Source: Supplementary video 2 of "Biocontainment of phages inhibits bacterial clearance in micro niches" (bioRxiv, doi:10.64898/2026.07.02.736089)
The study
The authors delete the capsid gene gp10AB from phage T7. The resulting T7Δcapsid can infect and lyse E. coli, but is designed to make viable progeny only in hosts supplying gp10AB from a plasmid. They test it in liquid culture and in microfluidic growth chambers.

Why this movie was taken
It shows a chamber pair that includes a mixed population of the two strains, unlike the single-strain chambers in the main analysis. Green: TB204 (sfGFP) with the capsid plasmid, replication-permissive. Magenta: TB205 (mCherry) with the control plasmid, not permissive for T7Δcapsid. Grey: phase contrast. Two ring-shaped chambers, about 6 µm wide and 1 µm high, open at the left towards the flow channel; in the first frame the upper holds both colours, the lower magenta only. Medium flows without phage, then with T7Δcapsid, then with wild-type T7 (each phage 4.8 × 10^6 PFU/mL); a label at top right names the phage. Images every 5 min; clock 0.0 to 34.2 h. Scale bar 10 µm.

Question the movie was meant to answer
How do the bacterial populations in a mixed-strain chamber and its neighbour behave under each condition?

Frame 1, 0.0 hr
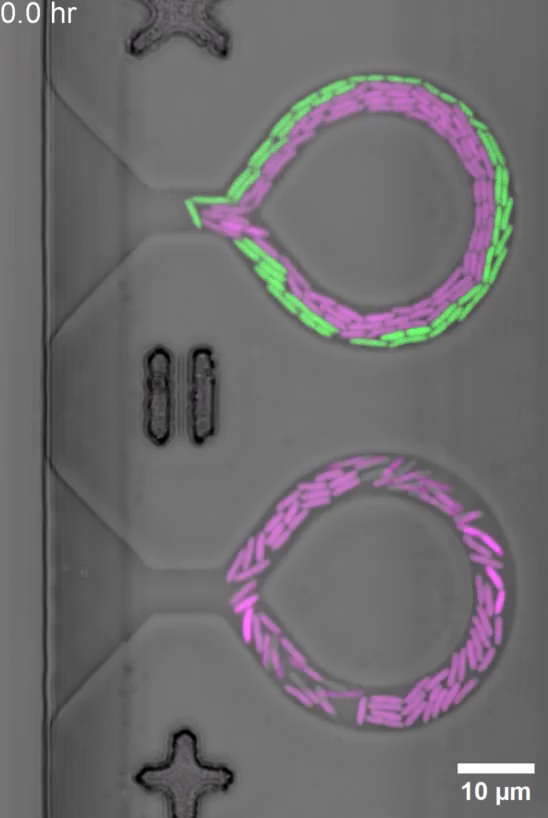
The system is two confined *E. coli* populations fed by a shared channel. Nutrients diffuse in through each chamber's mouth, and growing cells push their surplus siblings out into the flow, so a full chamber renews itself. T7 binds the cell surface, injects its DNA, copies itself and lyses the host. T7Δcapsid can do this in either strain, but only TB204 (sfGFP) supplies gp10AB, so only TB204 should assemble new virions. Those virions still lack the gene, so infecting TB205 (mCherry) should be a dead end. The experiment will probe whether permissive cells amplify phage and endanger their mCherry neighbours, in the same chamber or the next.

No phage label is shown yet, and neither population shows obvious lysis. In the mixed chamber, the cells are densely packed and aligned along the ring, with TB204 lining the outer wall and TB205 filling the inner lanes. These long single-strain bands probably reflect descendants staying in their lanes as they divide. The TB205-only chamber is still filling: its rods lie at varied angles with gaps between them. A few carry much more mCherry, probably cell-to-cell variation in expression, while the faint outlines beside others may be cells that shifted between exposures.

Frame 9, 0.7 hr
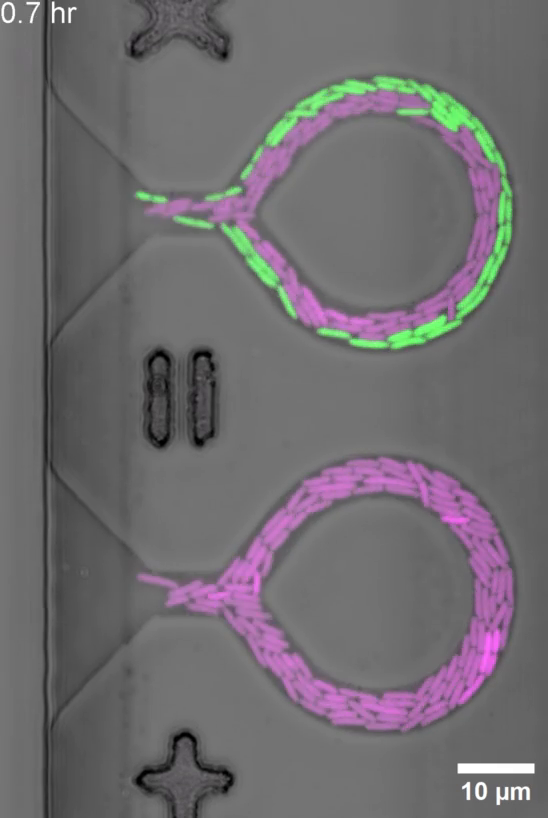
Growth without phage fills the TB205-only chamber and turns it into a self-renewing population. Its cells divide and close the gaps, first around the far side. The arm near the mouth loses several loose cells by 0.3 h, then refills by about 0.6 h as packed cells advance from deeper in. With no free space left, growth pressure probably aligns the rods along the ring and drives the file of cells now extending into the neck. The faint outlines vanish as packing stops cells from shifting, which supports motion between exposures. High-mCherry cells persist as a small adjacent group on the far side, probably relatives sharing inherited expression.

In the mixed chamber, both strains push cells into the neck. The TB204 lanes are less fixed than I suggested: the outer row thins near the mouth around 0.2 h, then TB204 becomes several cells thick farther along that arm and some push inward among TB205. This probably reflects mechanical rearrangement as cells leave and others grow, not a fitness difference.

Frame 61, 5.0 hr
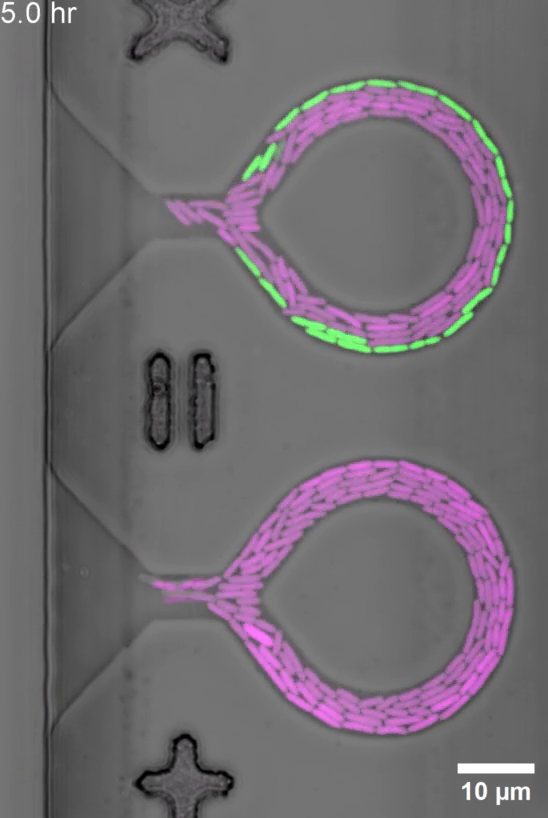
Growth without phage keeps both populations turning over, but TB204 loses ground in the mixed chamber, falling from about two fifths of the cell area at 2.7 h to one fifth at 5.0 h. Its multilayered patches thicken along the upper arm by 2.8 h. That arm then buckles, with rods of both strains lying across the ring and TB204 crowding the exit at 3.6 h. By 5.0 h TB204 is mostly a single file against the outer wall, while TB205 fills most inner lanes.

The buckling probably comes from growth compressing cells that cannot leave fast enough, and its release sweeps whole sibling groups out. The wall file persists from the far side, so deep lanes last longer than my previous note implied. TB204's decline could be this lineage drift or a cost of carrying gp10AB; one chamber cannot separate them.

The TB205-only population loses its mouth and part of the upper arm at 4.0 h, about a quarter of its area, and refills within half an hour. Abrupt clearance is therefore normal here without phage. Its high-mCherry group spreads along the far side, then disappears by 3.6 h, probably through export or reversion. Neither population shows obvious lysis.

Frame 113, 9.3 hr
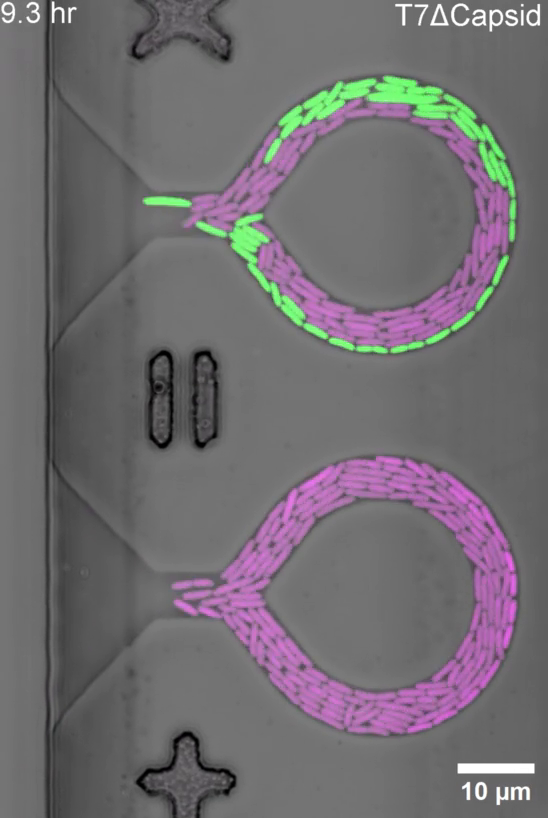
T7ΔCapsid is now being supplied, its label appearing at 6.8 h, yet both populations keep growing and neither shows obvious lysis. T7 lysed *E. coli* BL21 about 15 min after infection in rich medium at 37 °C [PMC8365609], so productive infection probably has not taken hold. At this dose there is about one phage per 200,000 µm³, hundreds of chamber volumes, and outflowing cells may carry away any phage caught at the mouth.

The mixed population loses about a quarter of its cell area from 6.4 to 6.6 h, just before the label. A gap opens in the upper arm with cells on both sides, the mouth empties by 6.8 h, and survivors refill the ring by 7.2 h. Cells can therefore be displaced and exported from the middle of an arm without phage; pale rods beside smeared mCherry are probably cells moving between exposures.

TB204 then rebounds. Its wall file fragments by 5.7 h and the lower arm has lost it by 6.8 h. Surviving far-side cells re-form a file most of the way to the mouth by 8.5 h, which favours lineage drift over a large cost of carrying gp10AB. TB205-only cells also vacate the mouth at 6.4 and 7.9 h and refill it, likelier export than lysis.

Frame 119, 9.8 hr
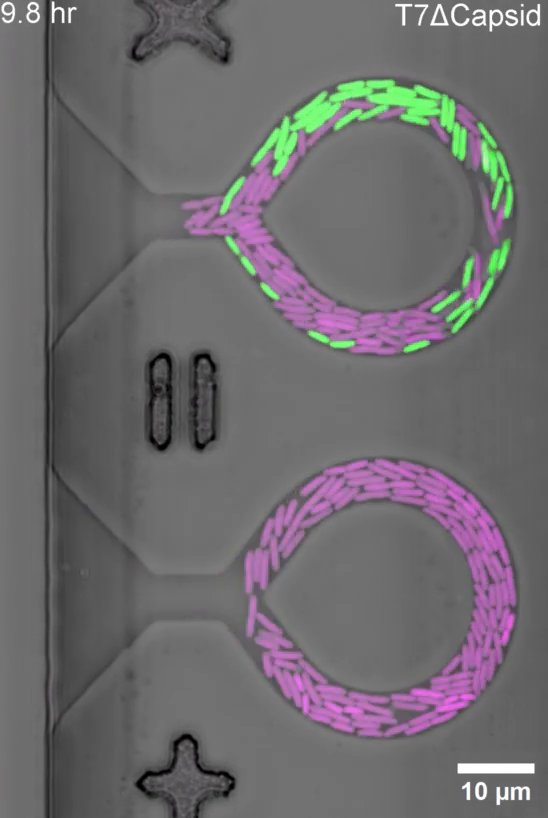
Both populations abruptly loosen, probably because cells are displaced and exported rather than lysed. The mixed chamber's far side is packed until 9.6 h, loosens at 9.7 h and is a sparse gap by 9.8 h. TB204 cells slide there from the outer wall toward the inner side, and the wall file breaks up. TB205 loses about a quarter of its area over this time while TB204's barely changes. A burst of permissive TB204 should have removed TB204 too, and the gap shows no visible remains of burst cells. A deep gap resembles the one that opened in the upper arm before phage, so it does not by itself show infection, although a few lysed cells cannot be excluded.

The TB205-only population clears its mouth at nearly the same time, losing about a quarter of its area from 9.5 to 9.6 h, and survivors spread back toward the mouth by 9.8 h. Pale rods lacking mCherry lie within these gaps and in the neck. They keep the shape of intact cells and leave nothing behind, so they are probably cells moving between exposures. The near-simultaneous loosening of both chambers suggests a shared disturbance of flow or pressure.

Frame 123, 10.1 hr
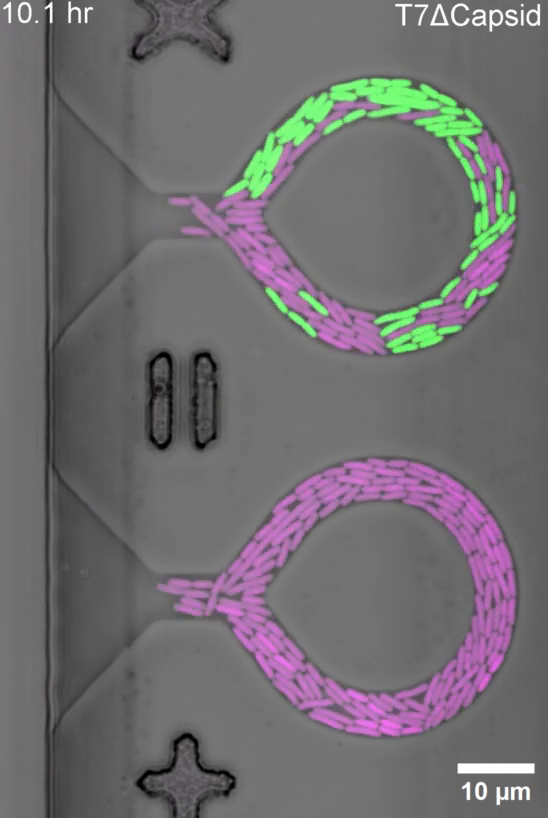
The mixed population heals its deep gap within minutes, as expected if cells had been displaced rather than lysed. Intact rods of both strains reoccupy much of the far side by 9.9 h and pack it by 10.0 h. Five minutes is too short for division to replace so many cells, so neighbours probably slid in; a productive burst among crowded TB204 hosts should instead have widened the hole. The TB205-only population refills its mouth and extends into the neck over the same period. Near-simultaneous loosening and recovery in both chambers suggests a shared mechanical or flow disturbance, though a few lysed cells or non-productive infections would be hard to see.

Refilling reshuffles the lineages: TB204 now runs along the inner side of the far region with TB205 outside it. Export then resumes. A TB204 cluster moves along the lower arm toward the mouth, while the leading TB204 cells there pass through the neck and are gone by 10.1 h.

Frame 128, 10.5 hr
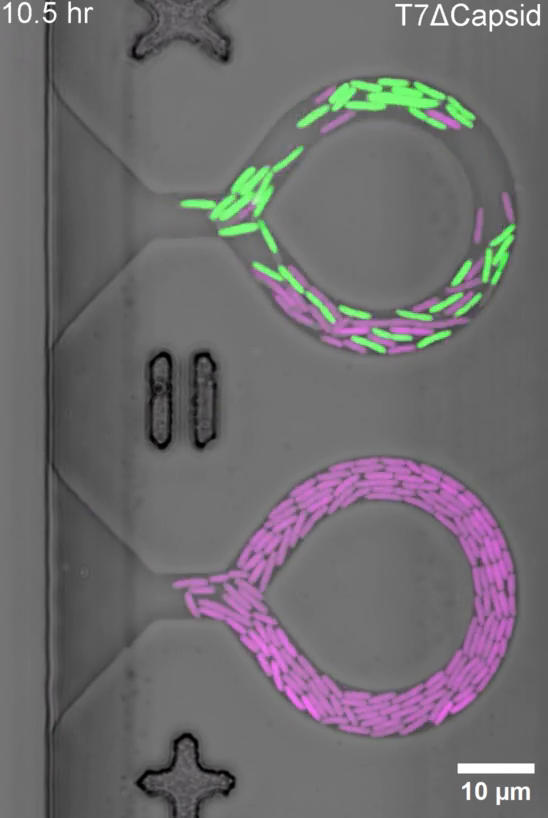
The mixed population abruptly loses about 40% of its cell area within 15 minutes, most likely because cells are swept along the ring and out of the mouth. The ring is packed until 10.3 h. The lower arm loosens at 10.4 h around a few TB204 cells with smeared sfGFP, and by the next frame most of its mouthward stretch is empty. Five minutes later cells from deeper in occupy that arm, while new gaps open on the far side and in the upper arm. Such whole-group sliding shows that the cells are being moved, and blurred mCherry and a pale rod fit motion between exposures.

TB205 falls by about half and TB204 by about a third. The vacated stretches are smooth, with no remains of burst cells, and resemble the clearance that preceded phage at 6.5 h. Lysis followed by rapid washout of the remains is still possible, because both strains would die beside phage-producing TB204, but nothing here requires it.

The TB205-only population stays packed and keeps exporting cells, so this disturbance is confined to one chamber. Growth pressure released at the mouth could do that without any change in the shared flow.

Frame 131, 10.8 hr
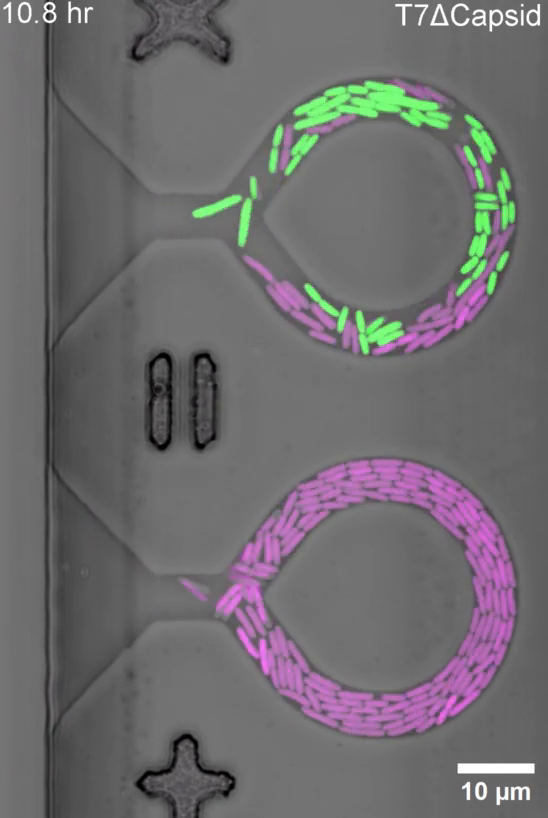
The mixed population stops losing ground overall, and its survivors regrow. Both strains repopulate the far-side gap by 10.7 h, partly by spreading from the lower arm. TB204 cells there are also more numerous and shorter by 10.8 h, often in end-to-end pairs, so division probably contributes, helped by the freed space. The upper TB204 patch persists throughout. Losses are now mainly near the mouth, where most of a TB204 cluster goes between 10.5 and 10.6 h, probably flushed out.

This regrowth fits the thinning having been export. Phage is not excluded, since 15 minutes is about one T7 infection cycle in other work [PMC8365609] and dividing survivors could include newly infected cells that still look intact. The long TB204 rods lingering at the mouth might be infected, because T7 can block host division, but length alone cannot show this.

The TB205-only population stays packed, loosening only at its mouth as cells leave.

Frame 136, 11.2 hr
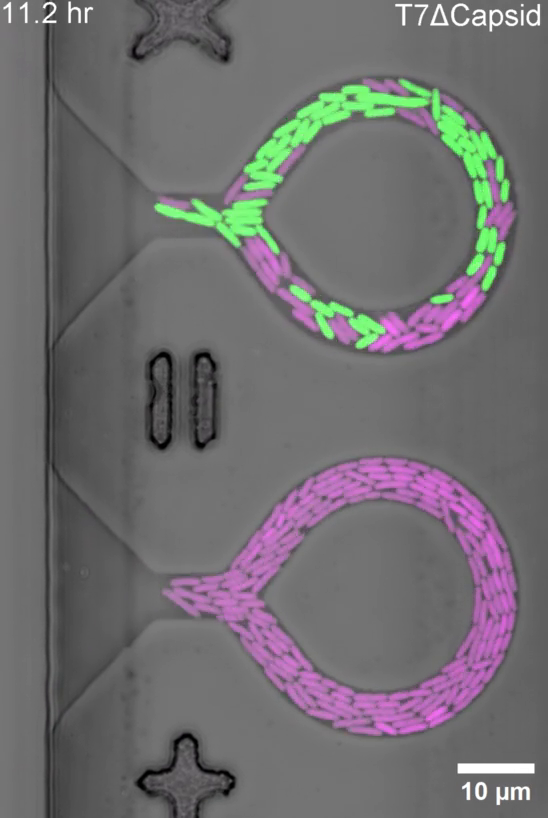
The mixed population continues to recover: over 25 minutes its cell area grows by about a third, equally in both strains, close to the hourly doubling seen without phage. TB204 from the upper patch spreads along that arm to the mouth by 11.0 h, carrying some TB205 along, and closes much of the junction by 11.2 h, with both strains in the neck. TB204 also thickens on the far side. Gaps along the inner wall of the lower arm show that the ring is not yet full.

Growth at this rate means that most cells were not in an advanced T7 infection for most of this period, since T7 shuts down its host. It does not exclude phage: cells infected within the last cycle, about 15 minutes, would still look intact. The long TB204 rods at the mouth stay intact to at least 11.1 h, weakening my suggestion that they were infected. Another long TB204 rod in the upper arm could be delayed division.

The TB205-only population refills its mouth and extends into the neck. A small far-side gap opens around 11.0 h and largely closes by 11.2 h. It could be a dead-end lysis, but cells sliding apart would look the same.

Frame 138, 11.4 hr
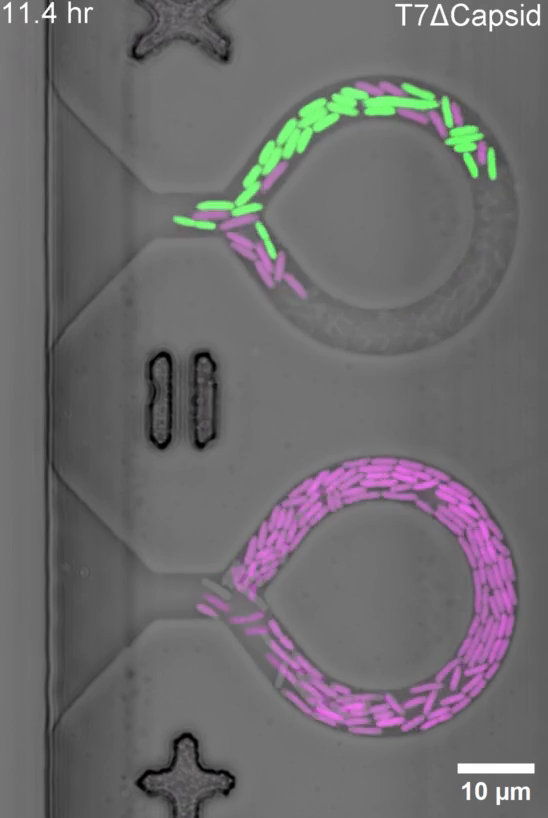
The mixed population is now undergoing mass phage lysis, starting deep in the ring. Cells of both strains vanish from among stationary neighbours along the far side and lower arm by 11.3 h, and by 11.4 h that whole arc is empty of cells. Faint mottled residue covers the places where they lay, probably burst envelopes whose fluorescent protein has diffused away. Loss in place with remains left behind separates this from the earlier clearances, which left smooth, clean gaps. In two 5-minute steps about three fifths of the TB205 and nearly half of the TB204 disappear.

Both strains were growing until just before, so most of these cells were probably infected within one short window of about one T7 cycle, by phage from one or a few earlier bursts too small to see. TB205 dies beside TB204, as expected if virions assembled in TB204 infect both; the frames cannot show which strain produced them. The upper TB204 patch and cells of both strains around the mouth remain, uninfected or not yet burst.

The TB205-only population is packed at 11.3 h, then loosens at its mouth and lower arm. Pale rods there still have the outline of intact cells and no mottled residue is visible, so they are more likely cells moving between exposures than dead-end lysis, which is not excluded.

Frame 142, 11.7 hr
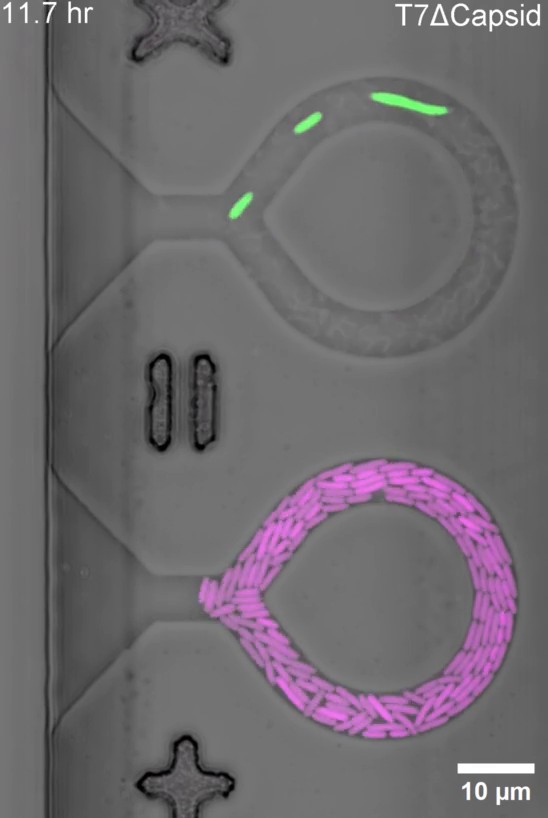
The second wave of lysis finishes the mixed population. The upper TB204 patch barely changes at first, then loses most of its cells within one 5-minute step at 11.5 h. Scattered survivors hold their positions while their neighbours vanish, so these cells are bursting in place rather than being exported. That synchrony suggests the patch was infected together, probably by phage from the deep burst, so it was delayed, not spared. The last TB205 cluster beside the mouth disappears between 11.6 and 11.7 h, through lysis or flushing.

Three TB204 cells remain. The two in the upper arm, including a very long rod, hardly lengthen over the last 10 minutes despite free space. They may be infected, since T7 shuts down host functions, but resistance or slow growth is possible.

The TB205-only population empties its mouth, refills it by 11.6 h and packs into the neck. Its earlier loosening therefore led to no spreading lysis, as expected if any T7Δcapsid infection there is a dead end.

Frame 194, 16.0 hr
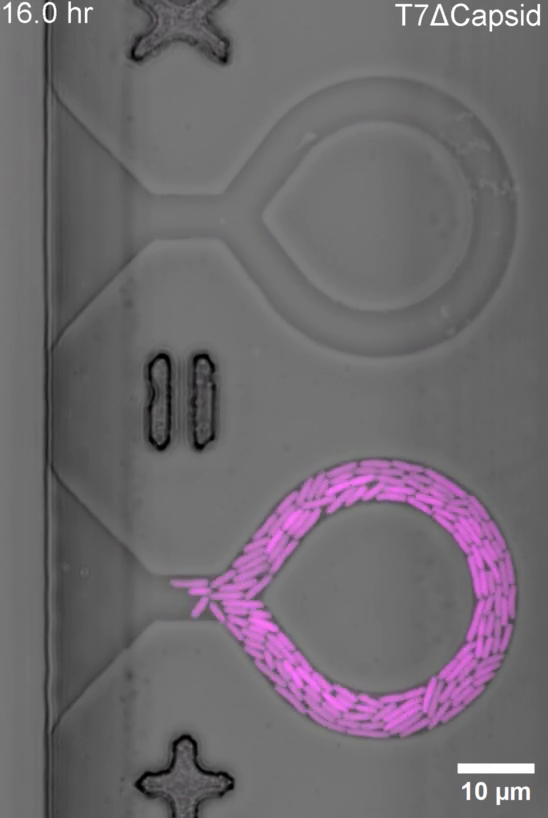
The mixed population is now extinct, while TB205 alone persists under the same T7ΔCapsid supply. The last three TB204 cells go one at a time between 11.7 and 12.1 h. The final one, a rod about 11 µm long, had lengthened by only about 8% in half an hour. It disappears in the same 5-minute step, between 12.0 and 12.1 h, that clears most of the pale residue, leaving only strands and specks. A pulse of flow through the ring probably swept both away, so its loss says little about whether that cell was infected, resistant or slow-growing. Nothing regrows through 16.0 h.

The TB205-only population loses its mouth and much of the upper arm at 12.5 h, about a quarter of its area, yet is packed again by 13.1 h. The upper arm loosens more mildly at 13.9 h and closes by 14.6 h, and the mouth thins again at 15.5 h and refills by 16.0 h. Pale rods in the first two episodes are probably cells moving between exposures, although isolated dead-end lyses could be missed. No killing wave spreads in over four hours, and growth and export continue. This fits TB205 being unable to amplify T7ΔCapsid, though few phage may have entered; wild-type T7 will test susceptibility.

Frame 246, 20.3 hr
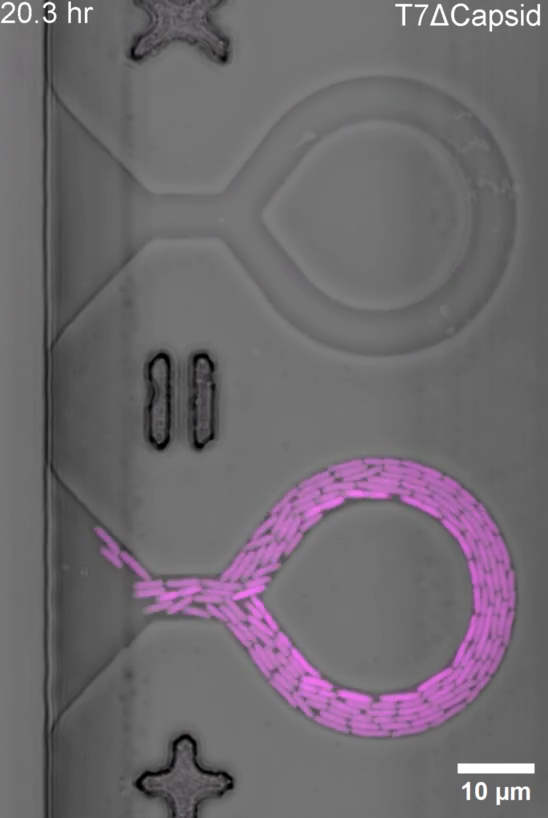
The TB205-only population keeps renewing itself after about 13 hours of T7ΔCapsid supply. Its deep ring never opens widely between 16.0 and 20.3 h, and the few oblique rods in the lower arm have fallen into line by 16.8 h, leaving files that follow the ring, as expected of sustained growth under confinement.

Turnover is concentrated near the mouth. Cells extend into the neck at 16.8 h. The mouth and adjoining lower arm loosen around 17.9 h, with pale rods among smeared cells, and most of the neck is empty by 18.2 h. The arms near the mouth loosen again at 19.0 and 19.6 h. By 20.3 h cells fill much of the neck and string out along the funnel wall. Pale outlines coincide with this looseness, so motion between exposures is likelier than lysis, although isolated dead-end lyses could be missed.

The mixed chamber stays empty, its remaining strands unmoved. No survivor regrows and no exported TB205 recolonises it, probably because outflow carries these cells away. The contrast still fits phage amplification depending on TB204, but does not show how often TB205 is infected.

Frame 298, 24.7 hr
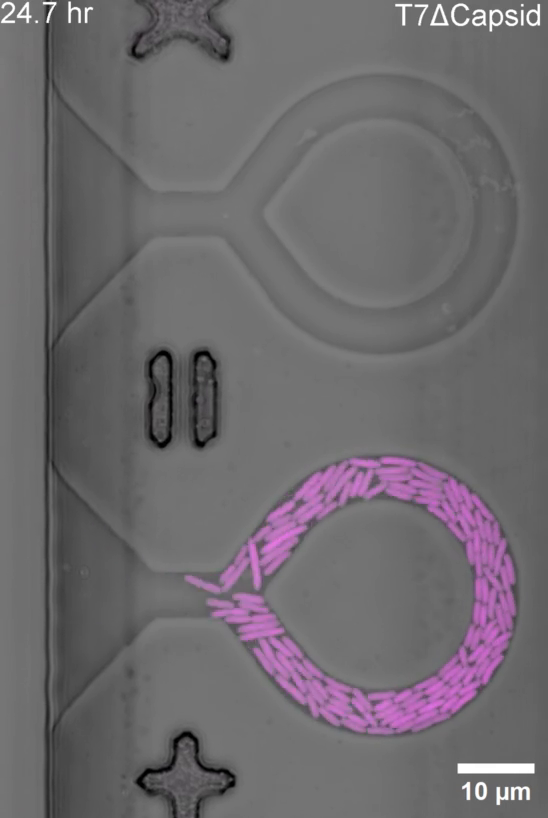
The TB205-only population survives two sudden, deep losses and rebuilds after each, still under T7ΔCapsid. At 21.7 h the lower arm is nearly empty along a long stretch, with a few scattered rods and a pale one, while cells with blurred mCherry crowd the mouth. By 22.5 h the arm is packed and the neck full, through sliding plus less than one doubling. From 24.1 h a second clearance opens the upper arm with cells on both sides of the gap, then thins both arms. At 24.3 h the population is down by about a third, its lowest point under T7ΔCapsid. By 24.7 h cells have spread back, though rods still tilt across a looser upper arm.

Plugs of cells sliding out probably explain both losses. The gaps are smooth, without the mottled residue left by lysis in the mixed chamber, and the survivors go on growing, roughly doubling in area every 70 to 80 minutes. A few dead-end lyses could be hidden among the moving cells.

A lone TB205 cell lies in the empty chamber's funnel at 21.1 h and has gone by 21.2 h, so arrivals occur without taking hold, probably washed away.

